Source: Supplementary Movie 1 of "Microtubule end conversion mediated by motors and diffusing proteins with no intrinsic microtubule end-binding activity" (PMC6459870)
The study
The authors use purified proteins, with no cells, to study how kinetochore components interact with the walls and ends of microtubules. They attach the plus-end-directed kinesin CENP-E, alone or with other microtubule-binding proteins such as the Ndc80 complex, to microbeads fixed on a coverslip, and watch fluorescent microtubules on these beads.

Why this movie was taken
It is the motor-only condition. Beads carry only truncated Xenopus CENP-E-GFP (motor domains, without the microtubule-binding tail). Green: GFP-coated beads, about 1 µm, immobilized on the coverslip. Red: GMPCPP-stabilized microtubules made from bovine brain tubulin labelled with HiLyte647. Microtubules are first bound to the beads with AMP-PNP, a non-hydrolysable ATP analogue, then ATP is added. Single panel, epifluorescence, 32 °C. The methods give one microtubule image every 4 s for up to 30 min in this assay; the exact timing of this movie is not stated and no clock is printed. Scale bar 3 µm.

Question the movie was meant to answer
How do stabilized microtubules behave over time on beads that carry only CENP-E motor domains when ATP is supplied?

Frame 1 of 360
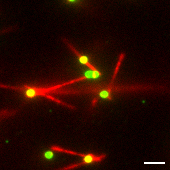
CENP-E is a kinesin that, in mitosis, carries chromosomes along microtubule walls toward plus ends, where the kinetochore must then stay attached. Here the system is reduced to CENP-E's motor domains, which normally walk by coupling ATP hydrolysis to alternating steps of the two heads. Because the beads are fixed to the coverslip, walking motors should move the microtubule instead, minus end leading, and draw its plus end toward the bead. The GMPCPP lattice hardly grows or shrinks, so changes in the length projecting from a bead should report sliding or release. The test is whether motors lacking the tail can keep hold of an end once they run out of wall.

At this moment, many microtubules are held by their walls. Filaments project from both sides of the upper bead and of the left bead, which gathers several into a splayed bundle, and the lower bead also holds more than one. This fits the strong binding AMP-PNP produces by locking motor heads onto tubulin, though one frame cannot show whether ATP has already arrived. Blurred stretches are probably segments tilting or swinging out of focus, free of the coverslip. Polarity is unmarked, so only the direction of movement could reveal which ends are plus ends.

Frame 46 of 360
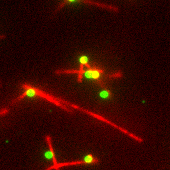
The microtubule-bead attachments are loosening, and the first filaments begin to slide. They barely change for about ten frames, as expected for AMP-PNP-locked heads, then reorientation starts around frame 12. ATP probably replaces AMP-PNP, letting heads cycle between bound and released states, although fluid exchange could also sweep or detach filaments.

The clearest run is on the left bead. Its filament that reached the bead pair is drawn back, the far end covering roughly 1 µm per frame between frames 19 and 22 while new segments emerge on the bead's other side, which fits directed transport better than release. On the lower-left bead a projection lengthens much more slowly, from about 1 to 2.5 µm after frame 30. The right-hand bead loses its long microtubule, and out-of-focus, transient filaments now cross the field, so some microtubules are free in solution and can be captured.

Not every filament is transported. The left bead's roughly 17 µm projection pivots but keeps nearly the same length from frame 23 onward, the upper bead holds a short filament steadily, and the bead at the field's edge catches one near frame 33 and keeps a projection of about 6.5 µm. These could be attachments by one end, or motors still stalled on the wall; hidden stubs leave this unresolved.

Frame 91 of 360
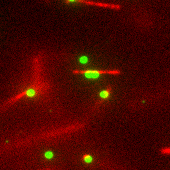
CENP-E motors are now clearly transporting microtubules, at very different speeds. On the bead pair, one filament glides steadily lengthwise at only about 0.05 µm per frame, keeping its length of 6 to 7 µm while shifting roughly 2.5 µm. Its leading end should be the minus end, since anchored plus-end-directed motors push the lattice that way, leaving the shortening side as the plus end still to reach the beads. Constant length argues against depolymerization, and steady direction against diffusion. The left bead moves a filament of its bundle almost ten times faster between frames 48 and 55, then loses it, and a blurred filament on the right-hand bead extends by about 4 µm between frames 66 and 84 before it is lost.

The two lowest beads hint at what follows. The trailing stub on the right one shrinks to the bead by about frame 69, and the filament is gone by frame 76. Probably motors ran out of wall and let go, though a bright spot remains there. On its neighbour the upward projection lengthens to over 4 µm, then detaches by frame 69, while the upper bead also empties.

The left bead's 17 µm projection abruptly leaves focus at frame 54, by tilting or release. Another filament meets this bead at its tip, swinging with no stub in line behind it from about frame 62 until now. That is long for a tip contact, but its far end is out of view and a hidden overlap with the wall remains possible.

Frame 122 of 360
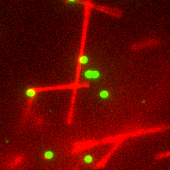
CENP-E motors on the upper bead have captured a free microtubule and are driving it along its wall. The filament first touches near one end, swings into line, then slides past the bead, its leading, presumably minus, end gaining about 2 µm every five frames, some eight times faster than the bead pair's filament. The trailing side shortens to match, so the roughly 18 µm filament is transported, not growing. Several motors probably share this job, so some heads stay bound while others step.

The bead pair shows what follows: its filament's trailing stub reaches the beads by about frame 107, the filament pivots there for about three frames, and it is gone by frame 112. That strengthens the idea that motors without the tail release once the wall runs out. The left bead's apparent tip attachment ends too, lost by frame 94 after some 30 frames. A new filament of about 8 µm is then driven across that bead at nearly 1 µm per frame until its trailing end arrives at frame 118. It has been held there, apparently end-on, for about five frames; for how long it can last is untested.

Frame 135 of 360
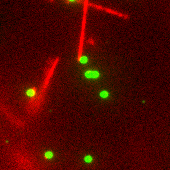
CENP-E motors on the upper bead have carried their microtubule until its wall has run out. The trailing, presumably plus, end starts about 9 µm behind the bead at frame 122 and closes in steadily at roughly 0.7 µm per frame, reaching the bead's edge now. This is faster than the leading end moved early in the run, and it does not slow on approach, so the remaining motors probably sustain full-speed sliding as the available lattice shrinks. The leading end has left the field, so length can no longer be checked, but the same steady motion as before favours transport over shortening. Whether the motors hold the tip or let go is about to be tested.

On the left bead, the apparent end-on hold in my last note was not stable: at frame 124 a filament of similar length crosses the bead again, then swings and changes overlap. This looks like release and rebinding, or replacement by another filament, rather than directed walking. Now a filament lies beside the bead with no clear contact, and the lower projection is no longer clear, so attachments here are not retained.

The field-edge bead still carries its filament caught near frame 33, whose projection has crept by only about 1 µm in some 100 frames. Its motors are probably mostly stalled on the wall.

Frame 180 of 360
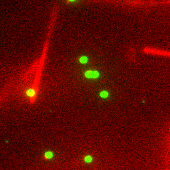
Motors on the upper bead fail the test: after carrying the microtubule to its trailing, presumably plus, end, they keep that end at the bead's edge only through frame 138 and lose it by 139. This is the clearest support so far that CENP-E motor domains alone cannot keep hold of a tip. With little wall left, fewer heads can bind, and once all are detached nothing, such as the missing tail, tethers the lattice. The released filament swings up and probably is caught by the bead at the field's edge.

That bead's own filament, almost motionless for some 100 frames, suddenly slides out at about 0.6 µm per frame from frame 135, its projection growing from about 8 to 12 µm or more before it vanishes by 145. Braking heads may have let go at last. The bead has lost both filaments by about frame 157, then carries another long, mostly blurred one from about frame 170.

Other contacts are brief. The left bead holds a filament by one end at frame 143 but is bare by 150. The right-hand bead holds another apparently near its tip at 173, gone by 180. Beads keep capturing, so wholesale motor loss is unlikely, although the bead image is an unchanging still and cannot report it. The left bead has just bound a new filament near one end, leaving a stub of about 1 µm; its direction of travel is not yet known.

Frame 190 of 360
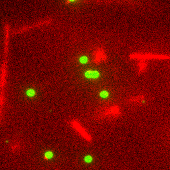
CENP-E motors on the left bead briefly drive their newly captured microtubule along its wall, then lose it well before its end arrives. The short side grows from about 1 to 3 µm by frame 183 while the long side shortens by a similar amount, so the filament is sliding, with the short side leading as the presumed minus end. Transport then becomes uncertain: the long side stops shortening and the leading segment blurs, perhaps because the filament tilts or the motors stall. By frame 188 it has left the bead, probably as the filament drifting away nearby, although about 10 µm of wall had still projected behind the bead.

This qualifies my earlier explanation: running out of wall is one route to release, but not a requirement. Possibly too few motors were engaged, so thermal swinging pulled the filament free. Short filaments also meet the lower beads at frames 185 and 188 without being retained. The beads are now essentially bare, except that the field-edge bead seems to keep its long filament, glimpsed out of focus around frame 186.

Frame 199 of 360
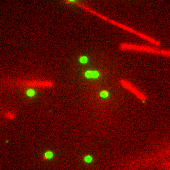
Free microtubules are meeting the CENP-E beads more often than the motors can hold them. A long filament drifts onto the upper bead and overlaps it at frame 195, but it blurs out of focus by the next frame and is gone by 199. It shows no directed sliding, so probably too few heads engaged, or it only passed above the bead. Another sweeps past the left side without binding, and the filament now beside the left bead has no proven attachment.

The bead at the field's edge does hold a filament, which comes back into focus and swings through roughly 15 degrees between frames 197 and 199 while its projection stays near 14 µm. That suggests pivoting without measurable transport, though a cut-off segment behind the bead could hide wall contact. It is probably the one glimpsed there earlier.

A filament entering from the right advances only about 1 µm over the interval, perhaps moved slowly by motors on an unseen bead, although tilting could contribute.

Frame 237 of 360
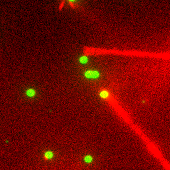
CENP-E motors are probably driving the filament entering from the right slowly: its leading, presumably minus, end advances about 5 µm over this interval, even as the filament swings near frame 205. This strengthens the idea of sliding on an unseen bead. The pace, about 0.13 µm per frame, is well below the upper bead's earlier run, perhaps because few motors pull or some heads are stalled.

The bead at the field's edge kept its 14 µm projection, swinging at nearly constant length and fading at times through tilting, and it is now only a faint blur. That outlasts the other tip-like contacts. Motors stalled on hidden wall could explain it as well as a true tip hold. On the other side of the same bead, a second projection shrinks from about 3 to 2 µm after frame 213, as if slowly drawn in by motors.

The right-hand bead touches a filament near one end at frames 217 and 218 and has lost it by 219. It now holds a long filament with no stub behind. This again looks end-on, but its durability is untested.

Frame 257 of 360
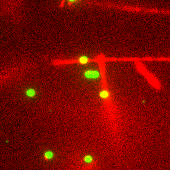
CENP-E motors on the right-hand bead are now driving the filament that looked end-on at frame 237, so that contact was the start of wall transport, not a tip hold. A stub appears behind the bead by about frame 240 and grows to about 5.5 µm, while the far end draws in. The end first caught is therefore leading, presumably the minus end. It overlaps the bead pair around frames 244 to 250, then swings clear without being retained.

The filament from the right advances another 4 µm or so, somewhat faster than before. It reaches the upper bead with no obvious change in speed and is off it at frame 254, so the hidden bead probably still supplies most of the drive.

At the field's edge, a projection near 14 µm is back in focus by about frame 243 and keeps swinging. Its fading was probably tilting, although replacement is possible. This hold remains exceptional: the left bead's contact at frame 247 is gone by 250.

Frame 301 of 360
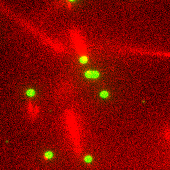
CENP-E motors on the right-hand bead carry their microtubule along nearly its whole length, apparently passing it to neighbouring beads before it is lost. The leading, presumably minus, side grows from about 5.5 to 13 µm by frame 286 while the trailing stub shrinks to less than 3 µm. That is roughly 0.25 µm per frame, with total length near 15 µm, so this is sliding. By then the filament has swung onto the bead pair and upper bead, whose motors probably share the load. The trailing end reaches the right-hand bead at about frame 293 and has cleared it at 294, while the filament still overlaps the others. By 301 what is probably the same filament lies beyond them, so extra motors extended the transport but did not keep the end.

The filament from the right advances roughly another 2 µm by frame 274, then mostly stays out of focus, with the upper bead bare at 272. The lower-left bead's capture is gone by 286. The field-edge bead's 14 µm projection is last clear near frame 288 and no longer visible now, through release or tilting. The upper bead now holds a tilted filament, perhaps by an end; its durability is untested.

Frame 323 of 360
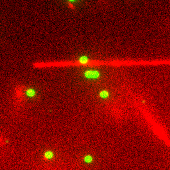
The long microtubule entering from the right seems to be tethered outside the field rather than transported. It swings roughly 9 degrees between frames 305 and 316, more at its visible tip than at the field's edge, so its pivot probably lies on an unseen bead. From frame 316 it lies across the upper bead, yet the roughly 7 µm beyond that bead changes too little to measure. At earlier sliding speeds it should have moved about 1 µm. The upper bead's motors may be too poorly engaged to pull, or the distant anchor may resist them; a stalled or end-held anchor cannot be distinguished here.

The upper bead's apparent end-on filament is gone by frame 305, so that contact did not last. Short filaments beside the left bead and lower-left bead at frame 308 are gone by 312, showing no transport. The field-edge bead still carries a short projection, but tilting could hide its true length, and wall contact remains possible.

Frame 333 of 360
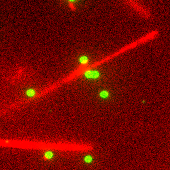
CENP-E motors on the upper bead and bead pair have probably taken over the long microtubule and begun driving it. By frame 325 it pivots around these central beads, so any hold outside the field has been lost; my tether explanation can apply only to the earlier pause. The side pointing toward the left bead changes little through frame 326, then lengthens from about 8 to 11 µm by frame 330. The opposite end comes into view at frame 332 and lies about 11 µm behind the beads at 333. Leading side growing while trailing side is drawn in fits sliding, minus end first, at roughly 0.6 to 0.8 µm per frame, near the upper bead's earlier full speed. Release from a resisting anchor could explain the sudden start.

The filament passes the left bead, but its leading segment blurs, probably by tilting, so engagement there is unproven. Another microtubule now lies near the lower beads without clear attachment, and the field-edge bead keeps its short projection. With much wall remaining, the end's fate is still open.

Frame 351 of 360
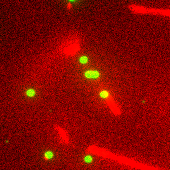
CENP-E motors on the two lower beads capture the neighbouring microtubule and carry it from one bead to the next. It overlaps both beads by frame 334 and slides at about 0.8 µm per frame, staying near 15 µm long while both ends are visible. Its trailing, presumably plus, end clears the lower-left bead around frame 343 with no clear slowing, so the second bead's motors can apparently sustain full-speed transport alone. That end reaches the second bead at about frame 349, and by 351 the filament has swung about 15 degrees, no longer clearly overlapping the bead. This suggests release, but a brief tip hold is possible.

The central filament does not keep advancing: with about 14 µm ahead of the beads and 11 µm behind, both sides stay unchanged between frames 335 and 337, so its motors stalled after a short run. It tilts out of focus. At frame 339 about 13 µm is visible, and almost none remains by 342.

The right-hand bead holds a short filament at frames 342 and 345, appears bare at 348, then shows a 3 µm projection, through recapture or a filament drifting past.

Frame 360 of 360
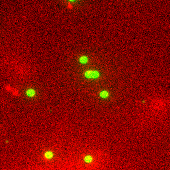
The microtubule carried along the two lower beads has been released. By frame 353 its trailing, presumably plus, end lies about 4 µm from the second bead, so the contact in doubt at frame 351 was at most a very brief tip hold. The filament then swings upright, blurs and drifts back over that bead by frame 359 without being retained, as expected for diffusion above the motors.

The right-hand bead loses its 3 µm projection by frame 353. Another filament overlaps the upper bead at frames 353 and 354, but moves sideways off it by 355 and drifts toward the left bead, so few or no heads engaged productively.

Only the field-edge bead still clearly carries a short projection, whose hidden geometry leaves its attachment type unresolved. Across this movie, CENP-E motor domains capture and transport microtubules along their walls, but in the best-resolved runs the end that arrives is lost within a few frames. The longer holds, on the field-edge bead and earlier on the left bead, have ends hidden by the beads or the field's edge. Wall transport and lasting end retention therefore appear separable, with retention probably needing extra microtubule-binding contacts, such as Ndc80 or the missing tail, which full-length CENP-E needs to track dynamic plus ends (PMC7475649).

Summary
CENP-E motor domains on fixed beads walk toward microtubule plus ends, so they push the filament past the bead, presumably minus end first. The clock is not stated; at 4 s per frame the movie would last about 24 min. At frame 1, AMP-PNP-locked heads hold many microtubules along their walls. From about frame 12 these attachments loosen, probably as ATP lets the heads cycle, and by frames 19–22 the left bead draws in a filament at about 1 µm per frame. Filaments slide without measurable shortening: slowly on the bead pair (about 0.05 µm per frame, lost by 112), and on the upper bead from about frame 104 to 135, at about 0.4 and later 0.7 µm per frame. That filament's trailing end reaches the bead at 135 and is lost by 139. Beads go on capturing filaments from solution. The right-hand bead slides one at about 0.25 µm per frame (frames 240–293), and the two lower beads carry another at about 0.8 µm per frame from frame 334, lost by 353. By frame 360 nearly all beads are bare, and only the field-edge bead clearly keeps a short projection.

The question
On motor-only beads, stabilized microtubules bind by the wall, slide until their trailing, presumably plus, end arrives, and are then lost within a few frames. The movie answers this clearly for transport and fairly well for release. The best sequence is frames 122–139 on the upper bead; frames 91–112 on the bead pair and 334–353 on the lower beads agree. Some filaments leave earlier, as on the left bead at frame 188 with about 10 µm of wall behind it. The answer is partial for end retention in general: polarity is unmarked and tilting hides ends. The left bead keeps a tip-like contact for about 30 frames (62–92), and the field-edge bead holds projections for over 100 frames. In the paper's companion movie with Ndc80 added to the beads, many filaments stay held by their ends to the last frame. That contrast fits retention by an added wall-binding partner, but this movie alone cannot show it.

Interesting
First, sliding speed varies more than tenfold, from about 0.05 to 1 µm per frame, on beads carrying the same motor. At 4 s per frame that is about 1–15 µm/min, within the 0.48–20 µm/min reported for CENP-E (PMC7475649). Some heads may be inactive or still AMP-PNP-locked and act as brakes. The field-edge bead's first filament fits this: it creeps about 1 µm from frame 33 to 134, then suddenly slides at about 0.6 µm per frame. The difference is fairly certain, the cause is not. Varying motor density and washing out AMP-PNP while tracking speed would test it.

Second, on the upper bead sliding does not slow as the last wall runs out (frames 122–135), and the end then stays at the bead for only about four frames. Few motors may therefore suffice for full speed, with release soon after the last wall is used. I am moderately sure; faster imaging of polarity-marked filaments, with motors counted by GFP intensity, would test this.

Third, the field-edge bead carries a swinging projection of about 14 µm, nearly constant in length, from about frame 170 to 288, with gaps when it leaves focus. It could be a rare end hold, stalled motors on hidden wall, or successive filaments. I am unsure which; imaging in depth with plus ends marked would distinguish these.

